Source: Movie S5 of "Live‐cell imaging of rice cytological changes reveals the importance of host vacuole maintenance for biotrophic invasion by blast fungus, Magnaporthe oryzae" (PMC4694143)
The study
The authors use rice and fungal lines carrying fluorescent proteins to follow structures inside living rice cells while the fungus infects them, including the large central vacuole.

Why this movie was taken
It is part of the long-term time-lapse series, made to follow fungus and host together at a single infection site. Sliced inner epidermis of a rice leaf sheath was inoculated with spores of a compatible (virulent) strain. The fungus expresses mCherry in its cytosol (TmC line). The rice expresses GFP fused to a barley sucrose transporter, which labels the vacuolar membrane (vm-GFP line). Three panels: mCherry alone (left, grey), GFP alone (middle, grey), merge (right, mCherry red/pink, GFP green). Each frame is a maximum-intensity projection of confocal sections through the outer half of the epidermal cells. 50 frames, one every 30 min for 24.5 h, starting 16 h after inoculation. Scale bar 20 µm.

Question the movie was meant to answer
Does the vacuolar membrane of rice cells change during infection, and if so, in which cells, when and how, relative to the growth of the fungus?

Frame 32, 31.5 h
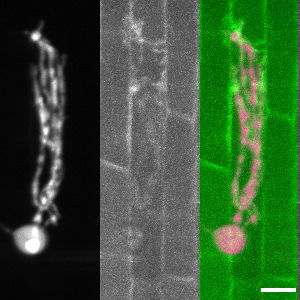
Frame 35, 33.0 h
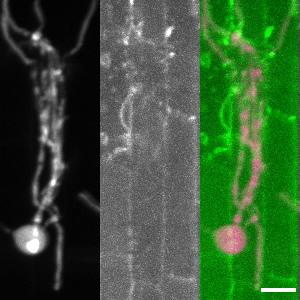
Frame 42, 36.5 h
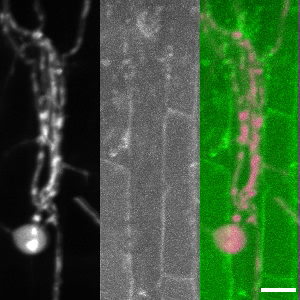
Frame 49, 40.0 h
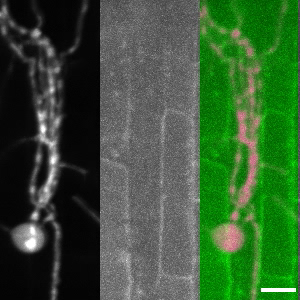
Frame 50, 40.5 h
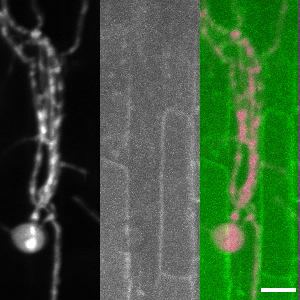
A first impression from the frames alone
Two hyphae from different colonies halt at about the same time over the one penetrated cell that keeps its vacuole, and one later loses mCherry. Seen: the hypha from the first cell reaches about 13 µm by 33.5 h and then nearly stops. The other colony's hypha enters the field around 32 h, advances until about 34 h and then also stops. This cell keeps a continuous tonoplast to 40.5 h, while other entered neighbours lost theirs in about 1–6 h. The other colony's hypha dims strongly at 40–40.5 h, while the stalled hypha nearby keeps its signal. Established: incompatible or primed rice cells can arrest invasive hyphae while still alive. Inference: this cell may be resisting, even in a compatible interaction, or may be uninhabitable for another reason. The near-coincident stops argue against chance failure of one tip. Other explanations are superficial growth of the second hypha, focal drift, or a field-wide slowdown.

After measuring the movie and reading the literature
Two stalled hyphae do not show cell resistance
Two fungal threads do stop over one rice cell that keeps its vacuole, but a third thread over a cell that lost its vacuole stops at about the same time and one of the two probably lies on the leaf surface, so this single movie gives no good evidence that the cell resists infection.

The decisive tests, depth of each hypha and host viability, cannot be run on these projections. The verdict rests on two hyphae over one cell in one movie.

The movements are as the first reader described. Hypha A, from the first infected cell, reaches 13 µm at 33.5 h and about 16 µm by 35 h, then stays put. Hypha B, entering from the right, stops by about 34 h. B loses about 70% of its signal between 39 and 40.5 h while A, another hypha and the colony do not. The cell's vacuolar outline persists to the end.

The reading as resistance is not supported. First, the halt is not special to this cell. Of three followed tips that remain in the field, all three stop by about 35.5 h, and one lies over a cell whose vacuole has collapsed. New fungal area falls from 339 µm² per half hour at 33 h to 14 at 35.5 h. Part of that fall is hyphae leaving the frame. S1-S3 show the measure can detect growth, although S2 has short lulls of similar size.

Second, B is probably not in the cell. It arrives blurred, slides 4-5 µm sideways and turns about 10° where it overlies the side wall, then locks. A hypha in a wall hole should be pinned. The crossing is close to the frame edge, so this is strong but not final. S1 has one similar thread, which swings and halts while its colony keeps growing and later fades. That also means B's halt needs no field-wide cause.

Third, A's visible end may not be its tip. A faint bent continuation fades away from it, and the projection holds only the outer half of the cells. A small branch would look alike.

The source paper mentions neither hypha in the passages read. Its only figure of this movie ends at 33 h. It notes that laser exposure lowers infection success, and it links hyphal damage to early vacuole collapse, not retention. Living, vacuole-intact cells at the infection margin are already described (PMC4802709).

What remains: one neighbour keeps its tonoplast at least 7 h after A appears, against 1.5 h marked in Fig. 5B. S2 has one similarly short hypha by eye. Delayed colonisation is possible, but A's entry is unproven. Most likely (about 0.65) this is a chance overlay of a surface hypha and an unspecific stop; the cause of the standstill and of B's dimming is untested.

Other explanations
1. Resistance or uninhabitability of this vacuole-keeping cell: about 0.08. For: tonoplast kept at least 7 h after A appears, against 1.5 h marked for second invasion in Fig. 5B; one slow hypha in a neighbour in S2. Against: B is probably outside the cell; the arc over a vacuole-lost cell stops too; no tonoplast lining is resolved along A, although it is seen in the first cell at 28 h, and A is thin and faint so this absence is weak. No viability data.
2. A genuine stall of A inside the cell for a fungal or depth reason, B coincidental: about 0.17. Fits A's profile; cannot be separated from the general standstill.
3. Focal drift alone hides the tips: about 0.05. Against: other hyphae and outlines keep brightness and width; exit of B alone from the slab is not excluded.
4. A and B inhibit each other: about 0.05, untestable here.
5. Field bleaching explains B's dimming: rejected.

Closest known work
Nearest: PMC4694143 (opened), same movie and system. Same: vacuole state compared with hyphal growth. Differs: hyphal damage goes with early vacuole collapse in first cells (98 of 120 irregular loci), and growth continues after collapse in second cells; no halt over a vacuole-keeping cell.
PMC4802709 (opened, passages): live, vacuole-intact cells at the infection margin, later dying; halting not addressed in the passages read.
PMC8248803 (opened, passages): vacuole rupture and death confined to the invaded cell, biotrophy re-established in second cells; no stall of two hyphae.
PMC5053420 (opened, passages): same imaging method; arrest of a fungal mutant with host defence; different genotype and tissue.
PMC7503722 (abstract only): focal ROS can block infection; a lead only.
Left as new: at most one neighbour keeping its tonoplast at least 7 h beside one stalled hypha, with entry unproven.

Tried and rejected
Lateral drift as cause of the halts: under 1 px while they happen. Field bleaching for B's dimming: rejected. Defocus of B at the end: no broadening, but slab exit not excluded. First tip tracker for B and the lower-hypha box failed; replaced in checks. Automatic tip position of the S1 thread picked up the neighbouring colony and was not used; its halt is read by eye, and its late fading was measured at fixed points later crossed by other hyphae, so is approximate. GFP on B is confounded by the bright wall, not used. New-area measure: finds growth in S1-S3, but S2 has short lulls, S3 ends at 37.5 h and S1 itself falls after about 50 hpi. Two scripts crashed. S4 not inspected.

